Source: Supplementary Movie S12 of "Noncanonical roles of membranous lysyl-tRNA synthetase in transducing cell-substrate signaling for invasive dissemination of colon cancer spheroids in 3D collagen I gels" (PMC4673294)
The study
The authors embed spheroids of human colon cancer cells in collagen I gels (2 mg/ml), film them, and test how KRS, ERK1/2 signalling and cell-matrix adhesion bear on cell behaviour.

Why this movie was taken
It is the control for an inhibitor experiment with U0126 and the KRS inhibitor YH16899. Parental HCT116 cells, which express KRS, are filmed with vehicle (DMSO) only. Single panel, grey-scale transmitted light; no fluorescent marker. Imaging began about 3 h after embedding. The clock appears to read days:hours:minutes and runs from 0 to about 1 day 8 h (32 h). The supplement's frame interval ("every minute for 30 min") does not fit this clock, so the interval is uncertain. Scale bar 40 µm.

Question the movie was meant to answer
How do the spheroid's outline and the cells at its edge behave over about 32 h without inhibitor?

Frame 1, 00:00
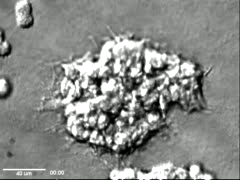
HCT116 colon cancer cells form a cohesive cluster about 130 µm across inside a collagen I gel; in other work, spheroid formation by these cells depends on P-cadherin, while E-cadherin is dispensable (PMC5773514). In epithelial cancers generally, edge cells can grip collagen through integrins, which signal through FAK, paxillin and ERK to drive actin protrusion and adhesion turnover. Whether cells leave depends on the balance between this traction and cell-cell cohesion. KRS normally charges tRNA with lysine, but a membrane-associated pool has been linked to laminin-receptor and integrin signalling, and so to ERK. With only DMSO present, this movie should show what the edge does when both KRS and ERK can act.

About 3 h after embedding, the spheroid is cohesive but already engaging the matrix. Many cells are still rounded and packed together, and the outline is lobed rather than smooth, so compaction is probably incomplete. Fine spikes, some about 10 µm long, reach into the gel from several sides, and on the flank away from the isolated cells the margin is drawn into pointed corners, as if anchored and pulling. Some of the fine strands could be collagen fibres under tension, which transmitted light cannot separate from filopodia. The nearby single cells and doublet remain mostly round, and no cell has clearly detached from the spheroid.

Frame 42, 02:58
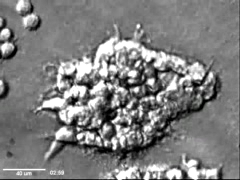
The spheroid's edge is moving from probing to polarised traction, while cohesion still holds every visible edge cell to the mass. Within the first hour, cells filled the notch between the pointed corners on the far flank, and that end moved roughly 15 µm into the gel. The corners therefore look more like footholds for spreading than fixed anchors. Sliding over neighbours and flattening onto the matrix could each contribute.

On the opposite flank, the response is slower and more local. One edge cell had tapered into the gel by 01:29 and has stayed extended; by 02:29 a second, at the lower corner, had sent out a thick process, now about 25 µm long. Their persistence, beside finer spikes that change shape and position, suggests that integrin adhesions are stabilising actin protrusions, as in leader-like cells elsewhere, perhaps with ERK support. The isolated cells stay round, so contact with collagen alone has not polarised them. The former doublet is now two distinct round cells, through division or loosened contact.

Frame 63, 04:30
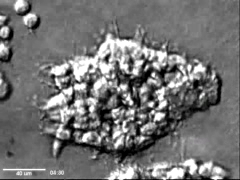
The spheroid's edge is now remodelling its grip, sharing protrusion among more cells rather than releasing any into the gel. The thick process at the lower corner stayed long until about 03:29, then shortened and swung toward the spheroid, to roughly 15 µm by 04:30. The tapered cell above it also drew back and broadened. So the earlier leader-like extensions were less stable than I suggested. Between them, by 03:59, neighbouring cells had pushed short processes into the gel, partly filling the gap. Local adhesion release with actomyosin contraction, alongside new actin protrusion, would probably produce this exchange; ERK could support such turnover, but this movie cannot test that.

The far end became blunter and advanced only a few micrometres, so its early spreading has slowed. Fine spikes now occur more widely along the upper margin. Inside, cell outlines shift between half-hourly images, consistent with neighbour rearrangement, though focus contributes. Two isolated cells put out small processes while staying largely round, so lone cells do probe collagen, without sustained polarity.

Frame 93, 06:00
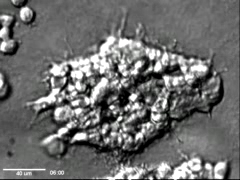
A few cells at the spheroid's edge are again pushing far into the gel, and one cell body now appears to be leaving while still tethered. At the lower corner, the old process had almost withdrawn by 04:59, and a branched, spiky one replaced it by 05:29. By 06:00 a rounded, smooth body about 20 µm wide sits beyond the margin, joined to the mass by a narrow neck. The cell has probably translocated along its new foothold, with cell-cell junctions resisting release, though a large bleb or broad lamella remains possible.

Above it, the tapered cell sent out a forked process that reached about 15 µm farther, mostly after 05:29. Between them, a cell rounded up and the short processes disappeared, so the sharing of protrusion I described was transient. This rounding could be retraction or preparation for mitosis. The far end bulges smoothly but barely advances, while spikes on the upper margin now reach about 25 µm. Nearby lone cells have come together into a chain, suggesting that they retain mutual adhesion.

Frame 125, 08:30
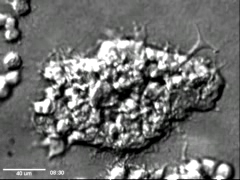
The spheroid's edge is still advancing by filling in behind its protrusions, without releasing cells. The body at the lower corner became angular and spiky within half an hour and remains joined to the mass at 08:30, so it is an adhesive cell or broad lamella rather than a bleb. Above it, the forked process shortened, regrew as a curved extension by 07:00, then withdrew. Thin strands crossed the gap around 07:30, and by 08:30 cell material fills much of it. Protrusions probably establish temporary grip while cell-cell junctions draw neighbours alongside.

At the upper shoulder of the far end, a branched process emerged mainly after 08:00 and now reaches about 30 µm into the gel. Its broad branch point suggests a cell exploring several collagen paths, though its base may have moved into focus. The far end itself hardly advances, and the tallest upper spikes have receded. The lone-cell chain lost one member by 07:00, but the other two stay pressed together as a doublet, so adhesion between lone cells is uneven rather than simply transient.

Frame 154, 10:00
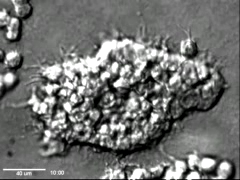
The spheroid's edge is moving its grip again: one explorer cell has drawn in its process, while others probe the gel on the opposite flank. On the upper shoulder, the branched process lost its fork by 09:00, leaving one thicker arm whose base had broadened by 09:29. By 10:00 a round body about 15 µm across sits there, still touching the margin, with thin spikes pointing outward. This supports a cell process rather than a collagen strand. The cell probably pulled its contents out of the mass while contracting the arm, leaving retraction fibres. Partial exit or rounding before mitosis would both fit, and no division is visible.

The lower-corner body lost its spikes by 09:00, then became a paler, irregular sheet, still attached. After 09:29 a cell higher on that flank sent out a thin process about 25 µm long, while curved filaments spread above it. Local adhesion turnover probably drives this exchange. The far end stays nearly stationary, and no cell has clearly detached.

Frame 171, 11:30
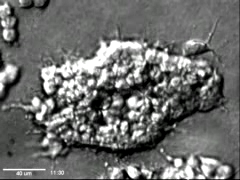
The explorer cell on the upper shoulder has turned its retraction into a new, polarised grip on the gel. Its round body flattened by 10:30, became a spindle with a forked leading process by 11:00, and by 11:30 sends one arm about 25 µm outward and another back along the far end. Since it respread without visibly dividing, mitotic rounding now looks unlikely. Rounding probably reset its adhesions, letting actin protrusions pull the body along new collagen contacts. It still touches the margin, so this is partial exit, not proven detachment.

On the opposite flank, the thin process withdrew by 10:30, left only short branches at 11:00, then regrew to about 25 µm: the edge appears to reuse a similar path. A notch has opened above its base, suggesting locally loosened cohesion, while the curved filaments there have gone. The lower-corner sheet regained tapered processes yet stays attached. The far end remains nearly stationary, so strong protrusion still yields little collective advance.

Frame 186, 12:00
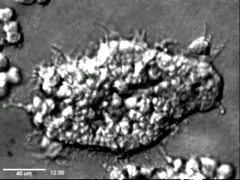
The explorer cell keeps its foothold while exchanging one leading process for several. Its outward arm shortened from about 25 to 17 µm and swung, the arm along the far end disappeared, and a short branched fan opened on that side. The body shifted only a few micrometres and still touches the margin. Actin protrusion at one front with adhesion release at another would produce this, so the polarity I described is already being revised.

Probing has also spread along the upper margin, where one spike became a curved process nearly 20 µm long, beside a cluster of shorter ones and a branched process on the shoulder nearer the lone cells. The roughly 25 µm process on the opposite flank persists but looks thinner and beaded, perhaps under tension. At the far end, a forked spike became a short knobbed one, suggesting retraction.

A thin strand from the neighbouring cluster now nearly meets the spheroid's lower margin; contact is unproven. Inside, a dark cleft sharpened as cells rearranged or focus shifted.

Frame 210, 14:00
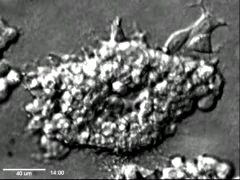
The spheroid's upper shoulder is changing from a single explorer cell to a small group invading together. The explorer was compact at 13:00, while a separate spike rose from the margin beside it. By 13:30 two or three flattened, triangular bodies lay side by side along a thick branched process, and by 14:00 they reach roughly 50 µm into the gel, still joined at their base. Neighbours probably followed the explorer's foothold while keeping cell-cell junctions; division could also add a body, but none is visible.

Elsewhere grip remains brief. An upper-margin cell extended a spindle at least 35 µm long by 13:00, contracted to a knob by 13:30, then re-extended partway. The thin process facing the lone cells was gone by 14:00, but nearby a lone cell now tapers toward a spheroid spike and appears to touch it. The far end's spike gave way to a smooth round lobe, either a loosened cell or a large bleb. The strand from the neighbouring cluster had shortened and turned aside by 13:00 and was gone by 13:30, so any contact there did not last.

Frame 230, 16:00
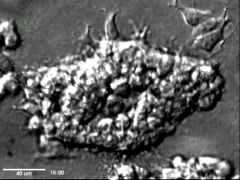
The spheroid now appears to have released cells, and they leave as a small group rather than one by one. By 14:30 the thick base joining the shoulder invaders to the margin had gone, leaving only slender trailing processes. By the printed 15:00, three spindle or triangular cells, perhaps four, lie side by side, separated from the margin by a gap of roughly 5–10 µm, with processes reaching farther into the gel. Traction at the outer tips probably overcame the junctions and adhesions at the base, while cell-cell contacts within the group held. A thin or out-of-focus tether could remain, and ERK's part cannot be read here.

The upper margin may be repeating the early steps: the re-extended process has become a curved cell body nearly 30 µm long, flanked by forked and tapered neighbours, while a spike closer to the lone cells came and went. A cell facing the lone cells also tapers outward. The far end's round lobe now lies flusher with its neighbours, favouring a loosened cell that re-adhered, though a retracting bleb still fits.

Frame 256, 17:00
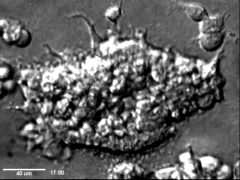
The upper margin is sending one more cell out into the gel while its neighbours probe far and briefly. The curved cell there had gathered into a body about 14 µm wide by 15:30. It has since sat about 25 µm out, held by a thinning tether with a fine process ahead. Contractility probably pulled its contents toward outer adhesions while junctions and retraction fibres still held the rear; no division is visible. Nearby, two processes grew to about 40 µm: one forked and then shrank by half, while the other persists and has hooked over.

The shoulder group regained a slender contact with the margin by 15:30, then lost it and packed into two blunt cells and a tailed one. My earlier "release" was therefore premature, though separation now looks clearer. The flat border lies between two cells already distinct at 15:00, so stronger mutual adhesion explains it without a division. A new process from the far end's upper corner, about 25 µm long, points toward them.

At the lower corner, several rounded cells now bulge outward as a lobe where a pale sheet lay, still joined to the mass. This flank is therefore advancing collectively, by cells moving together rather than by single escapes.

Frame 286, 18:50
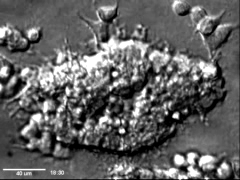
The shoulder invaders have spread from a packed group into a chain that is back in contact with the spheroid. By 18:00 the outer cell and the one nearest the spheroid were round. By 18:30, the printed time, the inner position holds a broad triangular cell gripping the gel, and a slender process about 25 µm long links the chain to the far end's upper corner. This makes the group's separation reversible, contrary to my last note. Two round bodies now lie where one was; division would fit, though a hidden neighbour could also have slid into view.

The tethered cell on the upper margin reversed its rounding, flattening into a two-horned body over a thicker stalk. Actin-driven respreading probably re-established outer grip while its rear, or a follower, filled the tether.

Toward the lone cells, a broad-based branched process reached about 30 µm by 18:00, then contracted to thin spikes, while edge cells below fanned out several tapered processes. Small refractile bodies inside could be dying cells, but remain unproven.

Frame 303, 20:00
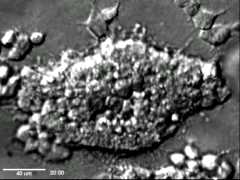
The spheroid's upper margin is now sending a second cell along the first one's foothold. The two-horned cell kept its outer position while its stalk and the hooked process beside it persisted through 19:30. By 20:00 a broad triangular cell fills the space between them, against the leader and joined to the margin by a narrow base. A follower probably spread along this route using cadherin contacts and matrix grip, which supports the follower explanation for the thicker stalk. Division remains possible but is not visible.

The shoulder chain keeps trading its link to the spheroid. Its inner cell spread broadly onto the far end's corner by 19:00, then rounded away by 19:30. By 20:00 it has flattened again, and a tapered process about 25 µm long meets the upper margin farther back, so adhesion is rebuilt elsewhere.

Near the lone cells, the tall spikes collapsed into a smooth dome by 19:00, probably a rounded cell or large bleb, then roughened into short probes. Two interior refractile bodies are no longer distinct; clearance or a focus shift would both fit.

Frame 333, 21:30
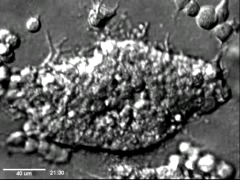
The upper-margin pair has pulled away from the spheroid instead of drawing more cells after it. Its narrow base thinned to a stalk by 21:00. By 21:30 the two bodies are packed together about 12 µm beyond the margin, with no clear stalk, only faint granular material between. Outer adhesions probably anchored the pair while contractility pulled in its rear. As with the shoulder group, contacts between the invaders seem to outlast those with the mass, though a fine tether could remain.

The shoulder chain lost its process to the upper margin by 21:00, and its inner cell became a smooth sphere about 20 µm across. Mitotic rounding is plausible; simple de-adhesion would also fit. A neighbour's tapered tail now meets a process from the far end's upper corner, so the link has shifted back there.

Near the lone cells, a single spike present at 21:00 became a forked process about 30 µm long within half an hour, so new probing there is fast. In the lower-corner lobe, the outermost cell changed from round at 21:00 to tapered at 21:30, reaching roughly 9 µm farther out while staying against its neighbours. Cells there can polarise without leaving the lobe.

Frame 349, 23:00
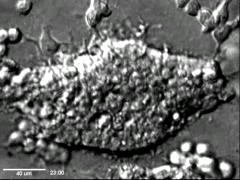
The forked process near the lone cells has carried a whole cell out of the spheroid's edge within about an hour. By 22:00 a teardrop-shaped body fills its base, its leading process reaching close to a round lone cell. By 22:30 the body has moved roughly 10 µm outward and become multipolar, then it barely advances. Actin-driven extension and outer grip, followed by contraction, probably produced this burst. Faint strands fanning between its processes at 22:30 could be tensed collagen or retraction fibres. By 23:00 the long outer process has shortened while another still points toward a different lone cell; thin rear strands remain, so release is unproven.

The upper-margin pair is linked to the spheroid again, by strands that become a tapered stalk by 23:00. My "pulled away" was therefore not lasting.

The shoulder chain's sphere is gone by 22:00, without a clear division, so brief de-adhesion and respreading fit as well as mitosis. A neighbour's tail still touches the far end's upper corner.

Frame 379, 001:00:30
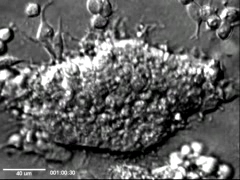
Edge cells near the lone cells now seem to be recruiting one another into the gel. The multipolar cell there had polarised by 23:30 into a teardrop with a forked front, rounded and shortened by 00:00, then re-extended a curved process about 25 µm long. Only in that last half hour did a second spindle cell appear beside it, where branched strands had been; both taper to the same point on the margin. A neighbour probably used the first cell's matrix track and cell-cell contacts, though a daughter cell could also fit.

The upper-margin pair lost its stalk by 00:00 and rounded; three round bodies are visible at 00:30. Mitosis is plausible, but a hidden cell could have come into view. A granular, spiky cell now fills part of the margin below.

The flank facing the lone cells has closed the gap to them and reaches the edge of view, so a whole side has advanced as a cohesive sheet. Rounded cells inside the mass have become harder to tell apart, suggesting tighter packing or thickening, although focus could contribute.

The shoulder chain's tail left the far end by 23:30 as its cells rounded, and one has since regrown a process that stops short of the margin. At the far end's lower tip, a thin sheet has crept a few micrometres farther out.

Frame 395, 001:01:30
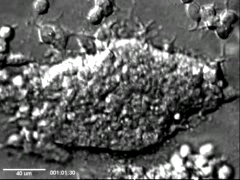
The recruited pair near the lone cells is giving up its shared foothold on the margin and gripping sideways instead. By 01:00 the teardrop cell had lost its curved front and its spindle partner had packed against its rear, with a narrow base still anchored. By 01:30 the two form one broad mass. That base is replaced by pale, irregular material, and a thin process about 25 µm long reaches along the margin to a newly triangular edge cell. Contractility probably shortened the tapers while mutual adhesion held the pair together. The irregular material could be a retracted rear or a third cell, so detachment is unproven.

The upper-margin round cells remain rounded and sit several micrometres farther out, without a clear division. Below them, edge cells have spread into a spiky dome, perhaps a new set of followers.

The shoulder chain regained contact with the far end's upper corner after 01:00, through a thin strand about 20 µm long. The pointed sheet at that end's lower tip still reaches as far as before, although its surface looks smoother, so this grip is holding while the links above it come and go.

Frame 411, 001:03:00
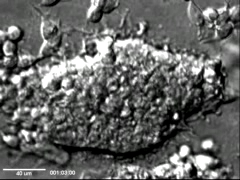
The recruited pair near the lone cells has rebuilt its grip on both the gel and the spheroid, so the base I described as being given up was only briefly replaced. By 02:00 the broad mass was multipolar, with an outward process about 25 µm long, another to the side and a tapered tail to the margin. By 02:30 two bodies with separate outer tips converged on one rear, and by 03:00 they lie in tandem, the inner one spread along the margin. Actin protrusion probably set new outer adhesions while cell-cell contacts kept the partners together and contractility realigned them.

The spiky dome on the upper margin had largely collapsed by 02:00, so those followers did not commit. One edge cell there sent out a thin curved process over 30 µm long by 02:30, which then shortened and branched.

The shoulder chain lost its strand to the far end by 02:00, then flattened into a rosette-like cluster whose mutual contacts persist. It stops about 10 µm short of the margin.

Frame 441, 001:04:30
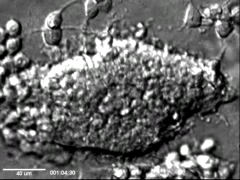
The pair near the lone cells has moved off the spheroid together, giving up the margin grip it had just rebuilt. At 03:30 its inner cell was still anchored, with flattened edge material running toward the lone cells. By 04:00 that cell had a blunt rear about 10 µm clear of the margin, and by 04:30 its rear is smooth and the outer cell sends a curved process at least 20 µm into the gel. Outer traction and rear contraction probably broke the base while cell-cell contact held the pair. The pale, ragged material left behind could be residual protrusions or a follower, so a tether remains possible. A straight strand now crosses the pair, either a long process or tensed collagen.

The edge cell beside the lone cells became a spindle by 04:00, then rounded.

On the upper margin, a forked process of nearly 30 µm rose by 04:00 and collapsed within half an hour, while the round cells beyond regained a thin tail to the spheroid. The shoulder rosette rounded up and relinked with the far end's upper corner by 03:30; that thin link appears to persist.

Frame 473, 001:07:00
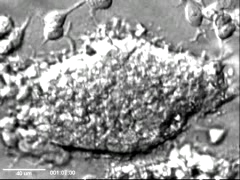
The pair that left near the lone cells is now consolidating in the gel rather than returning to the spheroid. The inner cell's sideways process, seen at 05:00, was gone by 05:30, leaving only a short rear tail. By 07:00 the two bodies press into one broad mass, with a thick, straight outward process that appears to touch the upper-margin invaders. Tension between outer adhesions and mutual contacts probably straightens it. The straight strand crossing the pair vanished quickly, favouring a cell process over collagen. The pale material behind the pair has mostly cleared, which supports separation, though a curved process now rises from the margin beside them.

A cell has also moved off the neighbouring cluster. It sat about 5 µm above that cluster at 04:30, put out short processes by 05:00, and by 06:00 became a triangular cell about 12 µm clear of it, where it has stayed. Release is probable, but this out-of-focus region could hide a tether. One lone cell became a spindle about 35 µm long by 05:30 and has held that shape since, so sustained polarity does not require coming from the spheroid's edge.

The upper margin's granular fringe drew in to short, knobbed probes, while the shoulder group is again linked to the far end by a thin strand. Brighter contrast from 06:00 is an illumination step, not a response of the cells.

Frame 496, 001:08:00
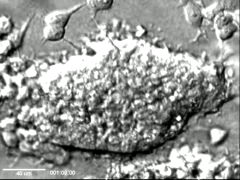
The pair near the lone cells remains tied to the spheroid, so my claim that it had separated was premature. By 07:30 the curved margin process had lost its free outer arm and met the inner cell. By 08:00 it had become a nearly straight strand about 15 µm long. This suggests that a bridge, belonging to either side, came under actomyosin tension. The two bodies are again distinct, with a narrow waist, while their outward process persists; opposing pulls could explain this, though a late division remains possible.

The upper-margin invaders' tail now aligns with a sharper, straight strand crossing the spheroid's edge, perhaps one tensed connection, although focus contributes. The lone spindle extends a slimmer process, and the shoulder group barely moves.

After 32 h with vehicle, the spheroid has escaped by two routes: small groups that link and unlink along its upper side, and a cohesive advance of the flank facing the lone cells, whose lower corner moved about 60 µm before leaving the view. KRS and ERK contributions need the inhibitor comparison.

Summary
The spheroid behaves as a cohesive mass whose edge cells continually make and drop grip on collagen. Actin protrusion, integrin adhesion and actomyosin contraction probably drive this, while cell-cell junctions resist escape, but none was labelled. At 00:00 many cells are round and only fine spikes probe the gel. By 10:00 the mass has lengthened from about 135 to 185 µm, filling the far-flank notch and spreading toward the lone cells. That flank then advanced as a whole: its lower corner grew a lobe of rounded cells from about 15:30 and moved roughly 60 µm in 27 h, about 2 µm/h, and by 24:30 the flank had met the lone cells and the edge of view. An upper-shoulder cell rounded at 10:00, respread by 11:30, and two or three bodies lay along its route by 14:00. They stood clear of the margin by 15:00. Upper-margin cells followed from 15:30, and a pair near the lone cells emerged between 22:00 and 28:30. These groups repeatedly lost and regained thin links to the mass. Between about 20:00 and 24:00 the interior lost its coarse, rounded-cell texture, consistent with tighter packing or thickening, though focus could contribute.

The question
Without inhibitor, the outline becomes longer and uneven rather than expanding equally. The flank facing the lone cells advances collectively, the far end creeps, the upper margin sends out cells, and the lower margin stays smooth and shifts only about 5 µm (compare 00:00, 10:00 and 001:08:00). Edge cells probe from the start, and from about 14:00 they invade as small groups that keep mutual contacts (17:00, 001:00:30). Complete release remains uncertain, because tethers reappear and may lie out of focus; one strand still joins a pair to the margin at 001:08:00.

The movie answers the descriptive question clearly for this one spheroid, but release only partly. File order supports its identity as the control: the preceding file is an ERK-reporter movie, as S11 should be. The next two files, by order the U0126 and YH16899 movies, show spiky spheroids that stay compact with no invading group in the sampled frames; the first kept its length within about 5% from 10 to 24 h. This fits a need for ERK and KRS, but each is a single spheroid that also began smaller or rounder and with fewer neighbours, so it is no proof.

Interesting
1. The lower margin barely moves for 32 h while the adjoining lower corner advances about 60 µm. Local collagen density, tension shared with the neighbouring cluster, or a sloping edge could explain this. I am confident of the asymmetry, not its cause. Collagen reflection imaging in 3D, with and without a neighbour, would test it.

2. Invading groups relink to the spheroid by strands that straighten. These could be tensed bridges that transmit force or guide followers, though out-of-focus continuity is possible. I am moderately sure that links recur. Mosaic membrane labels would show who makes them; laser cutting and recoil would show tension.

3. Most lone cells stay round, whereas emerging edge cells polarise readily; one lone cell became a spindle by about 29:30, and a cell that moved off the neighbouring cluster became triangular by 30:00. Earlier neighbour contact may prime polarity, or the lone cells may be less fit or differently embedded. I hold this tentatively. Compare dissociated and spheroid-derived cells in the same gel with viability, cell-cycle and ERK reporters. P-cadherin is the junction to block, because HCT116 spheroid formation depends on it and not on E-cadherin (PMC5773514).

